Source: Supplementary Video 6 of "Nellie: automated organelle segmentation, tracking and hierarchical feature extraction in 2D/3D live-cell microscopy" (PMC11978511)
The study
The authors present software that segments fluorescently labelled organelles in 2D or 3D live-cell movies, places marker points in them, links the markers between adjacent frames, and interpolates motion for any voxel to draw tracks.

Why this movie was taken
It is one of a set of example movies covering different organelles and microscopes. Here a cell with fluorescently labelled peroxisomes was filmed as a 3D timelapse on a lightsheet microscope. Grey to white is peroxisome label intensity; any lines drawn over it are the program's interpolated tracks, not a biological signal. The main panel is a strongly magnified region in which single pixels are visible. The white-framed inset at top left appears to show the same region smaller, though the paper does not describe it. No drug treatment is mentioned. The cell line, peroxisome marker and meaning of track colours are not given for this movie. The authors' lightsheet movies were generally taken at one volume per second, but this is not stated for this one. There is no clock or scale bar in the frames shown.

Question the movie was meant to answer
How do the labelled objects move, if at all, and how do the drawn tracks relate to that movement?

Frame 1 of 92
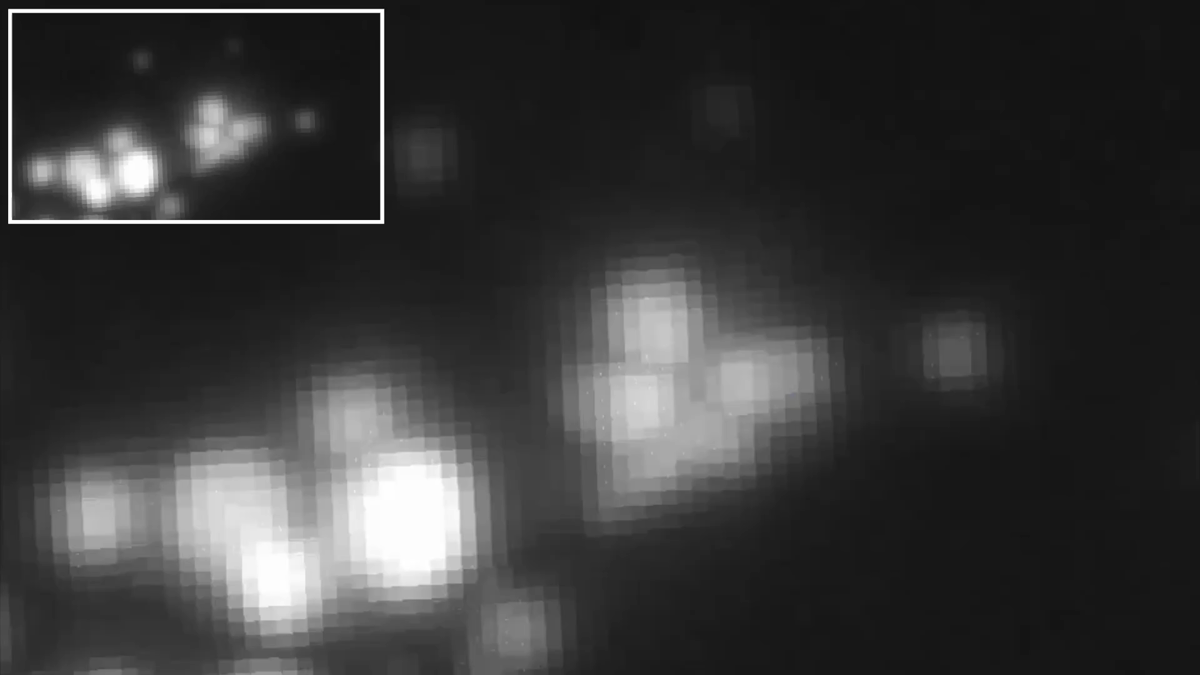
Peroxisomes are small, single-membrane compartments, typically a few tenths of a micrometre across in mammalian cells, that oxidise very long-chain fatty acids, break down hydrogen peroxide and help make ether lipids. They import finished enzymes from the cytosol and multiply largely by elongating and dividing. In other mammalian cells most of them jiggle in place, held by crowded cytoplasm and contacts with the ER and other organelles, while a minority make fast, directed runs on microtubules driven by kinesin and dynein. This movie asks which of these behaviours the labelled peroxisomes show, and whether Nellie's tracks follow them faithfully.

In this region the peroxisomes sit mostly in two crowded groups, one with at least four bright bodies and the other with three or four dimmer, partly merged ones, while a few faint peroxisomes lie alone. The brightest body could be a large peroxisome, one rich in marker, or several packed too closely to separate; blur hides their true sizes and outlines. Likewise, touching signals could be neighbours, an elongated peroxisome or an incomplete division. The faint ones may carry less marker or lie off the plane of focus. No tracks are drawn yet, and one frame cannot reveal motion, so this is the starting arrangement.

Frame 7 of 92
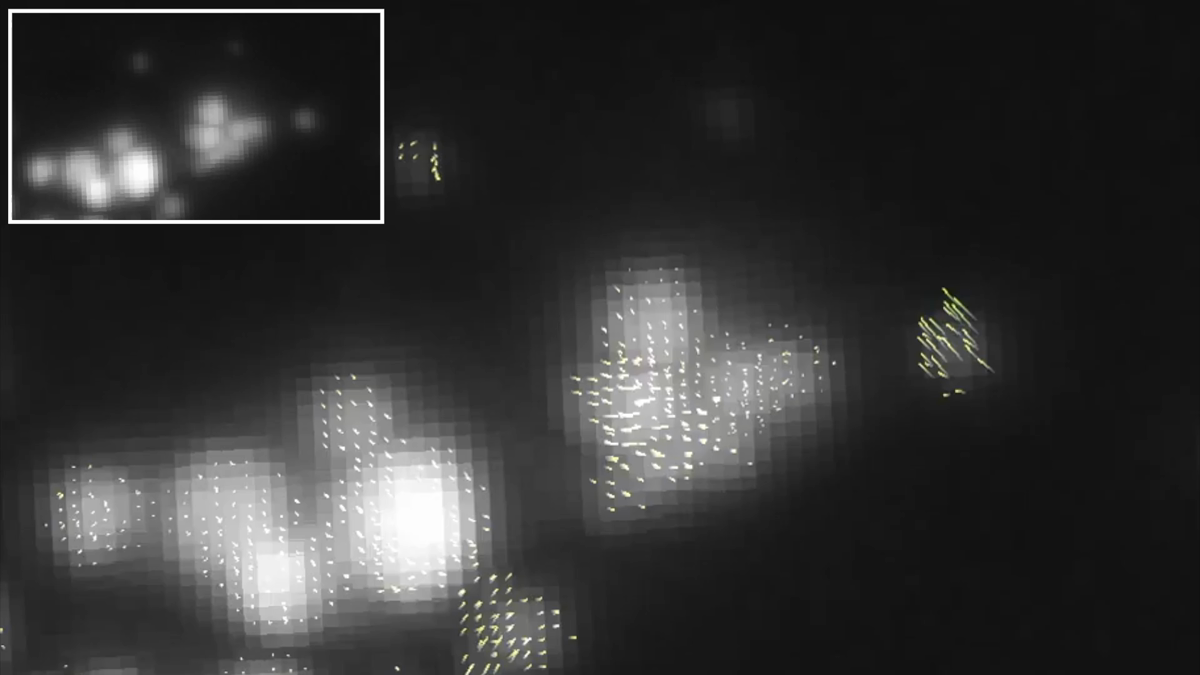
The peroxisomes make one small, uneven step. The two faint ones above the groups shift most, down toward them by about 15% of their apparent width, one also slightly left and the other slightly right. The lone peroxisome beyond the dimmer group moves only about 7% of its width, up and toward that group, and the one below the brightest body moves mainly away from it. Both groups keep their members, with no fusion, division or run. Such unlike directions argue against the whole cell drifting and fit local jostling in crowded cytoplasm or on tethers, though neither is labelled.

Nellie's first tracks follow this only in part. The lone peroxisome has the longest, nearly parallel lines; their direction matches its shift, but they are several times longer than it. The peroxisome below the brightest body has shorter lines on a slant that does not match its visible shift, and the faintest has no track although it moves. Long lines therefore do not mark the most mobile peroxisome. In the dimmer group, sideways lines could reflect jostling or uncertain matching of merged signals. The many lines per peroxisome are interpolated points, not separate particles. All signals and the background dim together, so marker loss is not needed to explain it.

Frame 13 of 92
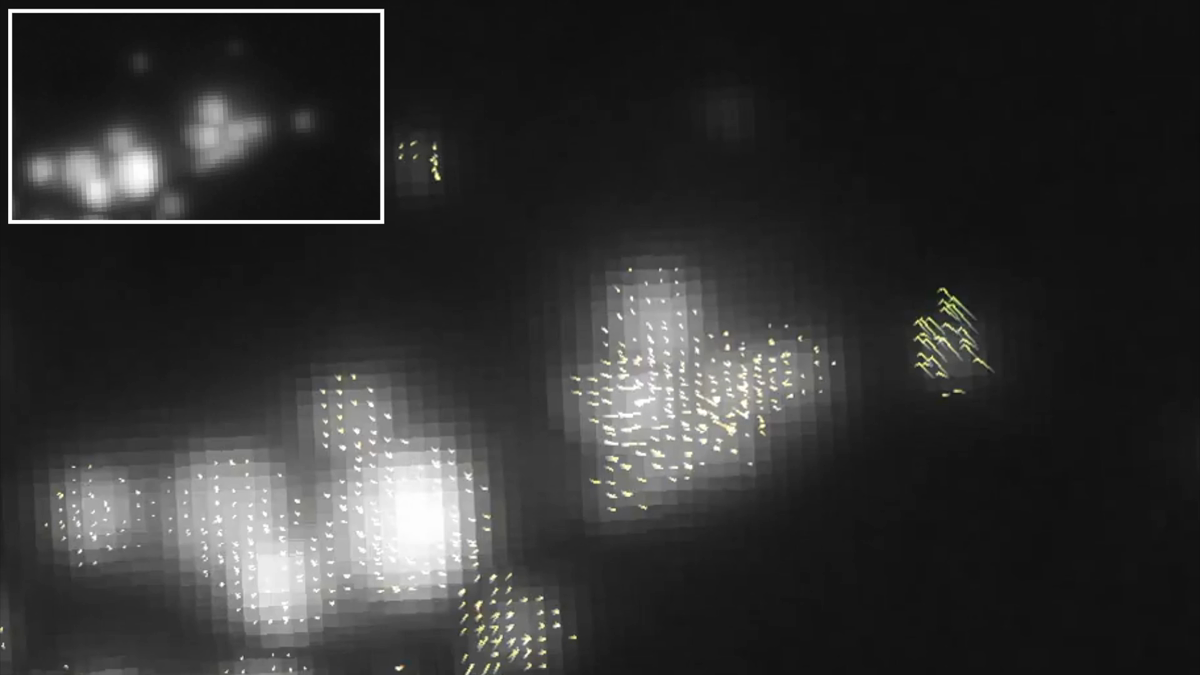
The lone peroxisome beyond the dimmer group changes direction, which looks more like confined jiggling than a motor-driven run. After its earlier step up and left, it shifts slightly left and down, and its tracks now bend into hooks at their leading ends. Thermal agitation and pushes from the active cytoplasm could produce such a turn, as could a loose tether, but two small steps cannot distinguish these. The display holds each volume for several frames, so the stillness before this step is not evidence of a pause.

In the dimmer group, new, longer tracks appear where the side peroxisome meets its neighbours, yet the group's outline hardly changes. Their mixed slants could reflect slight jostling, but probably also uncertain matching between overlapping signals; they do not show fusion or division. The brightest group stays in place with very short tracks, so its members still behave as a closely confined cluster.

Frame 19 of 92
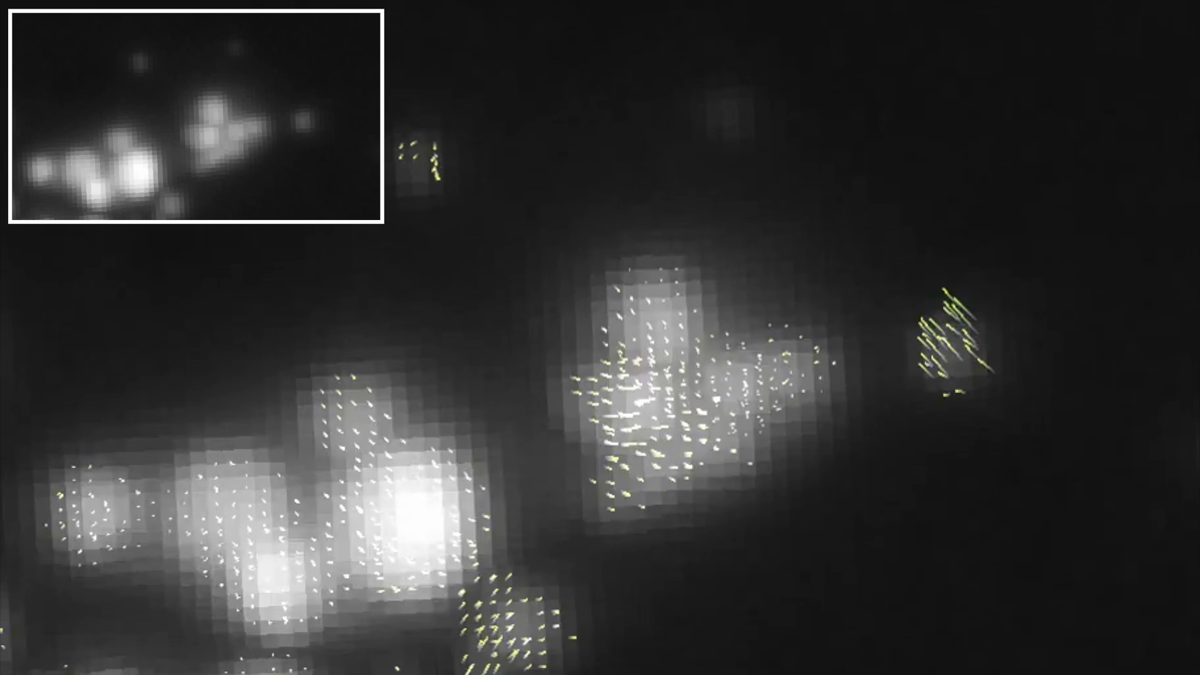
The peroxisomes do not move at all in the second half of this interval, because the same volume stays on display while Nellie's tracks change. The lone peroxisome keeps its position, slightly left of where it began, and every member of both groups keeps its place and brightness. This stillness is therefore not evidence of tethering or of a pause in transport.

The change lies only in the drawn account of the motion. The lone peroxisome's tracks lose their hooked tips, leaving the nearly straight lines that run up and toward the dimmer group. The dimmer group's side peroxisome loses its long, mixed-slant lines, while its neighbours keep their sideways ones. These are the segments added in the previous step, so the track display has probably been stepped back by one time point while the image has not yet followed.

Since the lone peroxisome itself did not reverse, losing the hook does not weaken the earlier evidence that it turned. That turn, seen in the organelle as well as in its tracks, still favours confined jiggling modestly over a steady motor-driven run. Tracks and image no longer refer to the same moment here, so their fit should not be judged from this view.

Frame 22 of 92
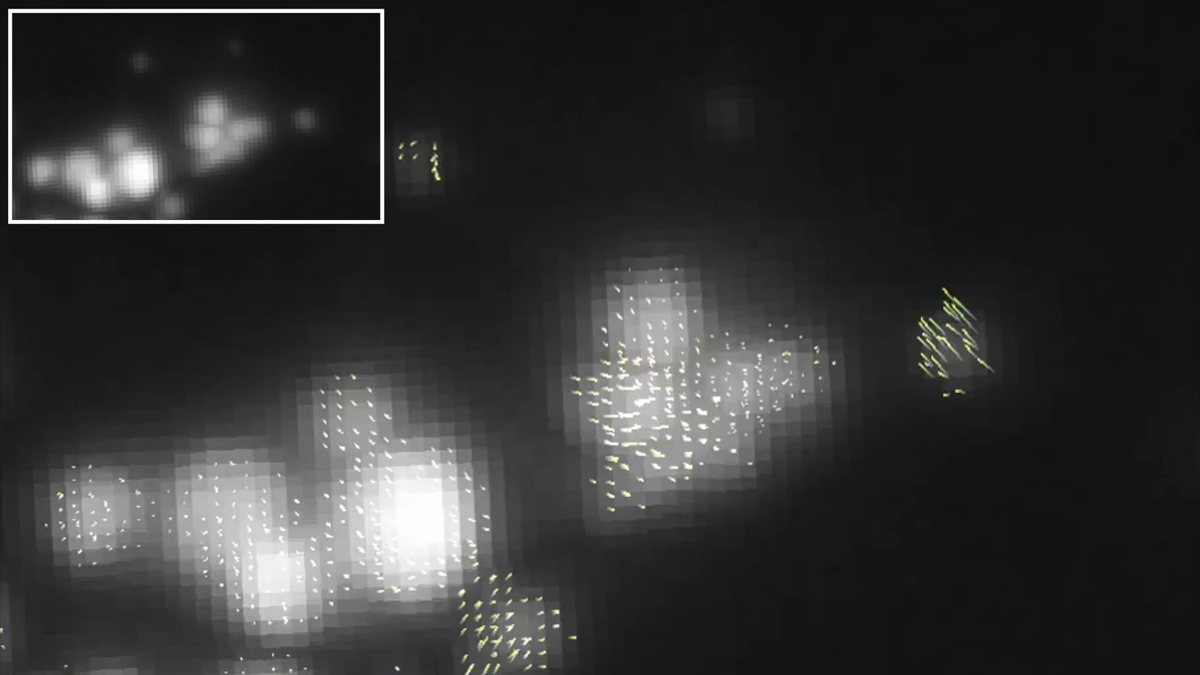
The peroxisomes return to the positions they held at frame 7, because the image has now been stepped back one time point; this is replay, not a return trip. The lone peroxisome shifts away from the dimmer group and slightly up, by about a tenth of its apparent width, which exactly undoes the turn it made at frame 13. The peroxisome below the brightest body reverses its last step as well, moving down and away from it, while the two faint peroxisomes above the groups barely change. Both groups keep the same neighbours, with no run, fusion or division.

Nellie's tracks stay as they were after losing their hooked tips: nearly straight lines on the lone peroxisome, sideways ones in the dimmer group and very short ones in the brightest group. The image has thus caught up with the tracks, and both again describe the first step of the recording.

Read in recorded order, the lone peroxisome made two small steps in different directions, which fits jostling within a small space. The reversed step adds no new evidence for motion, tethering or a pause.

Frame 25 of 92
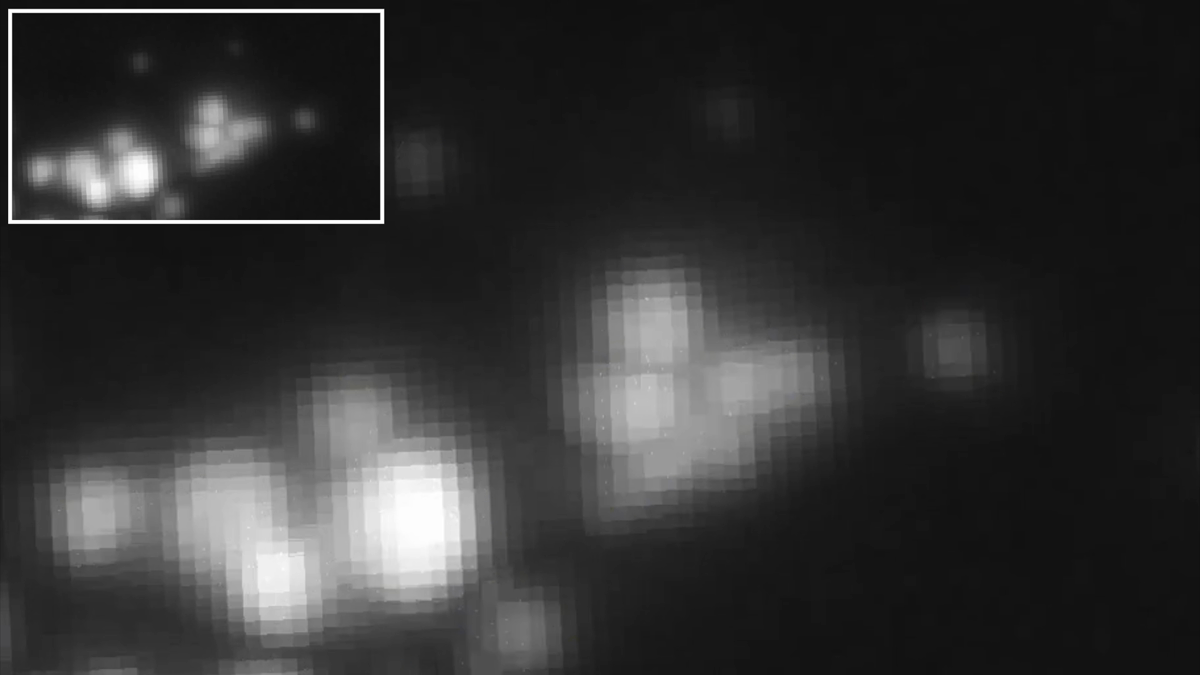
The peroxisomes stay exactly where they were at frame 22; only Nellie's tracks disappear. The lone peroxisome remains slightly above and nearer the dimmer group than in the opening view, and the two faint peroxisomes above the groups still sit lower than they did there, so this is the arrangement after the first recorded step and not the starting one. Removing all lines together fits tracks being stepped back to the first time point ahead of the image, as happened at frame 19.

Without the lines, the dimmer group shows an upper, a middle and a side peroxisome with a fainter extension below, still blurred together. Both groups keep their neighbours, with no fusion, division or run.

The peroxisomes remain about a tenth dimmer than in the opening frames even with no tracks over them, and the background is dimmer too. The earlier dimming was therefore not caused by the overlay. A change in illumination or display, or some bleaching, could produce it, but a loss of marker from individual peroxisomes is not needed.

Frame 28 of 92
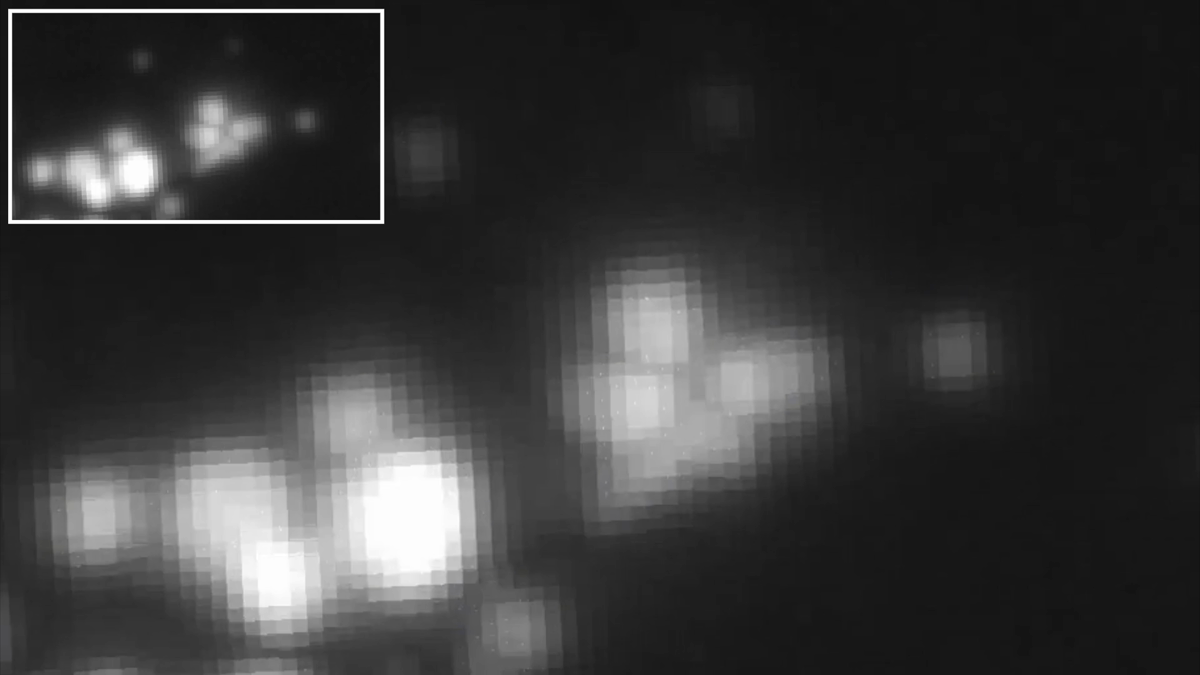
The peroxisomes step back to their opening arrangement, so the shifts seen here are the first recorded step played in reverse. The two faint peroxisomes above the groups move up by about 15% of their apparent width, one also slightly right and the other slightly left, while the lone peroxisome drops slightly and edges away from the dimmer group. In true order these directions are the opposite. They remain useful in one respect: with no tracks drawn, the image alone shows that isolated peroxisomes in one cell moved by unequal amounts in different directions, which simple whole-cell drift cannot explain. Jostling by active cytoplasm or by moving ER contacts would fit, though depth changes could contribute.

In the dimmer group, the side peroxisome's core stands out more clearly, but its neighbours remain, so this is not evidence of division. The brightest body's core looks wider because nearly all signals and the background brighten together by about a tenth or more, which pushes more of it into saturation; growth or protein import is not needed. Both groups keep their members, with no run or fusion.

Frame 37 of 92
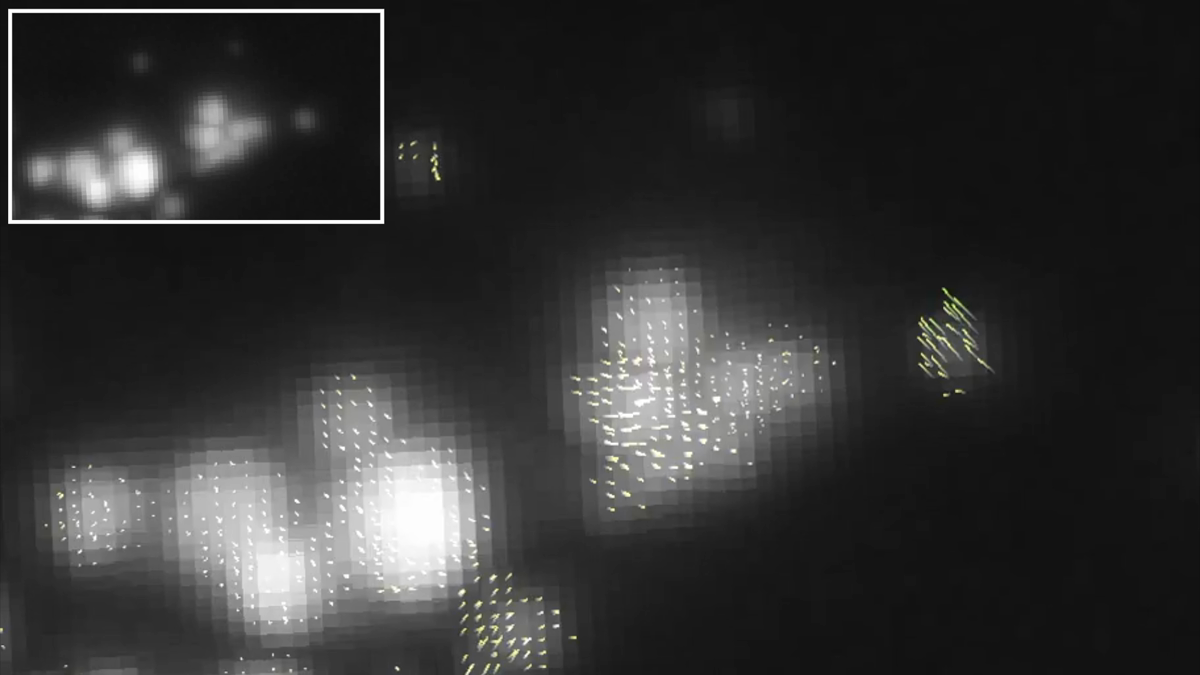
The peroxisomes repeat their first recorded step, because playback has returned to the start and is running forward again. The two faint ones above the groups move down, the lone peroxisome beyond the dimmer group edges up and toward it, and the peroxisome below the brightest body moves mainly away from that body, each by roughly 7–15% of its apparent width. The arrangement and tracks match those of frame 7, so this is the same motion shown again and not a second, independent jostle. No run, fusion or division appears.

Nellie's lines on the lone peroxisome agree with its shift in direction but are several times longer than it. In the brightest group, the largest body and its upper neighbour share short, similarly slanted ticks, while the peroxisome just below has ticks on the opposite slant. Those first two may be nudged together, though their blurred signals could also share assignments. One faint peroxisome has uneven tracks and the faintest has none despite its shift, so weak marker probably limits detection. The brightest body's apparent shrinkage accompanies dimming of every signal and the background, so it is not evidence of lost material.

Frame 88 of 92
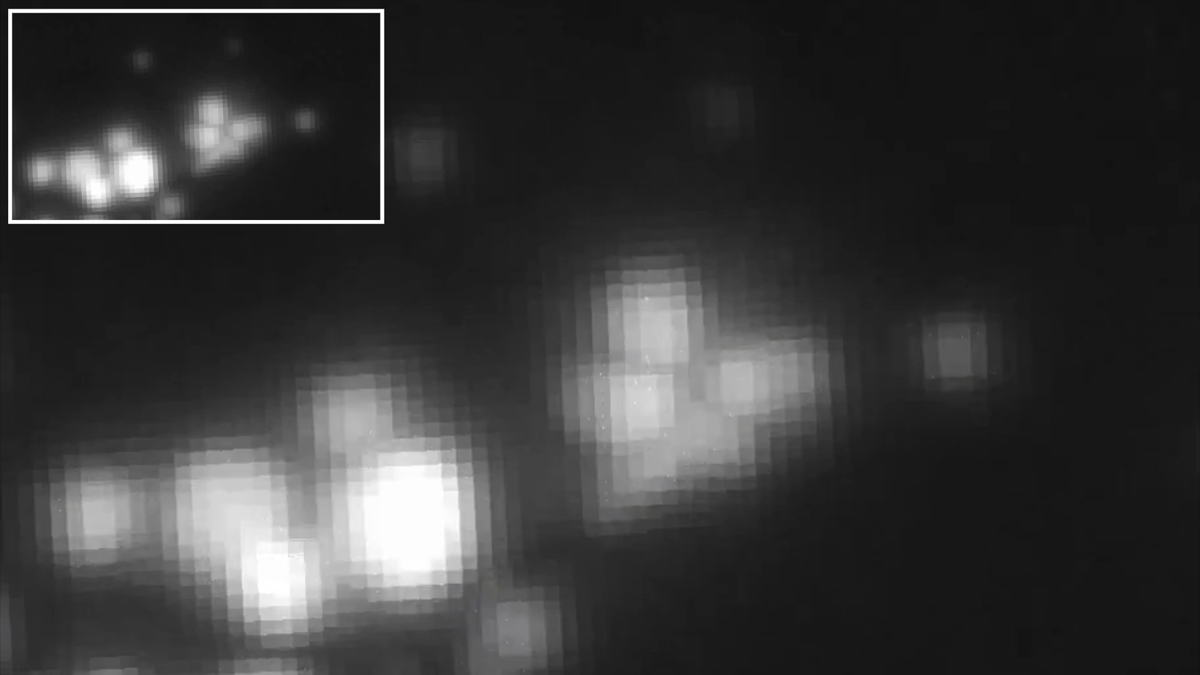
The peroxisomes end in their opening arrangement because the recording keeps being replayed: over this interval the same three volumes run forward and then backward, twice reaching the start again. The two faint peroxisomes above the groups therefore sit higher, the lone peroxisome beyond the dimmer group is slightly lower, and everything is brighter, exactly as in the opening view. The repeated rises and falls are one small set of movements shown again, not oscillation, and no fusion, division or long-range run occurs in any pass.

What remains is two recorded steps. In the first, the isolated peroxisomes moved in different directions by about 7–15% of their apparent width. In the second, the lone peroxisome turned down and toward the dimmer group while the two faint ones hardly moved. That fits local jostling, perhaps with tethering to the ER, whose own movements peroxisomes can follow in other mammalian cells (PMC7966214). Only about a tenth of peroxisomes make fast directed runs in such cells (PMC7966214), so seeing none among so few organelles over two steps does not exclude them here.

The brightest body widens as everything brightens, so growth is not needed to explain it.

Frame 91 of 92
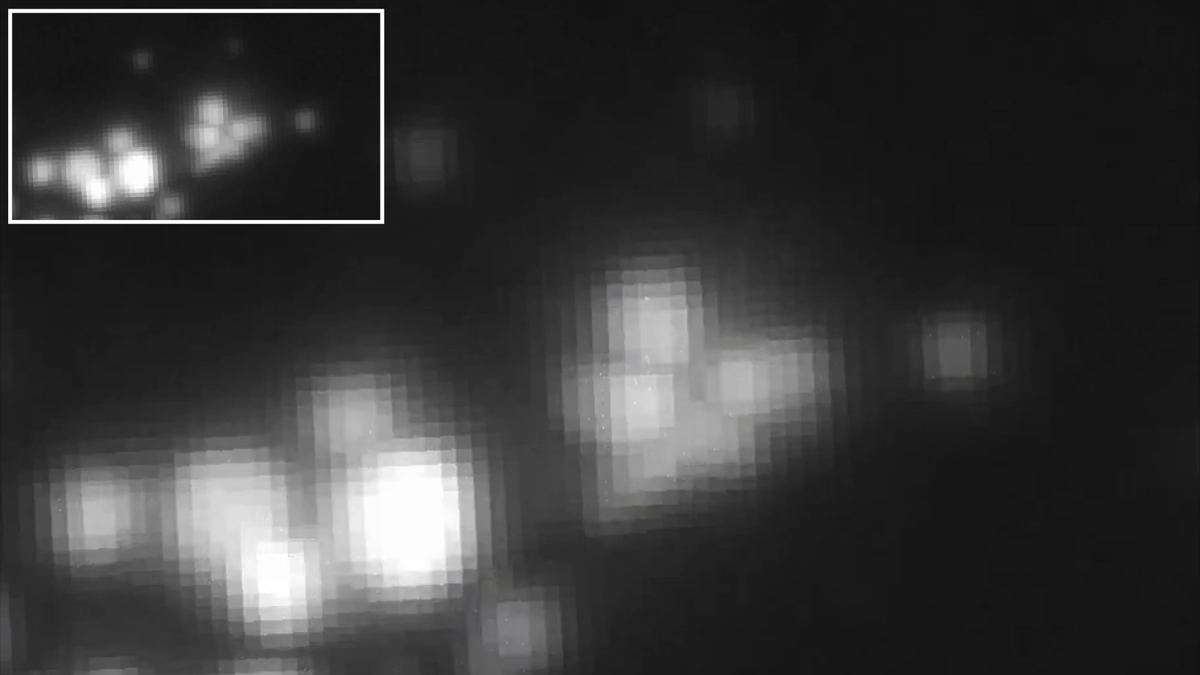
The peroxisomes do not move, join, divide or change in marker signal over this last interval, because one volume, the opening one, is held on display. This stillness is not evidence of tethering or of a pause in transport. The tiny specks on the peroxisomes are probably the starting points of Nellie's tracks, since similar specks are already present before any line is drawn; they are not structures inside the organelles.

Across the movie, the peroxisomes made two small, unequal steps within a stable arrangement. That fits local jostling in crowded cytoplasm, possibly with tethers to other organelles, better than sustained microtubule transport, but no cytoskeleton or tether is labelled. Nellie's tracks followed the lone peroxisome beyond the dimmer group best: both steps agree in direction, but the first is drawn several times too long. The tracks are least certain where signals merge or the marker is weak, and they disagree in slant with the visible shift of the peroxisome below the brightest body. Replayed volumes add no independent support.

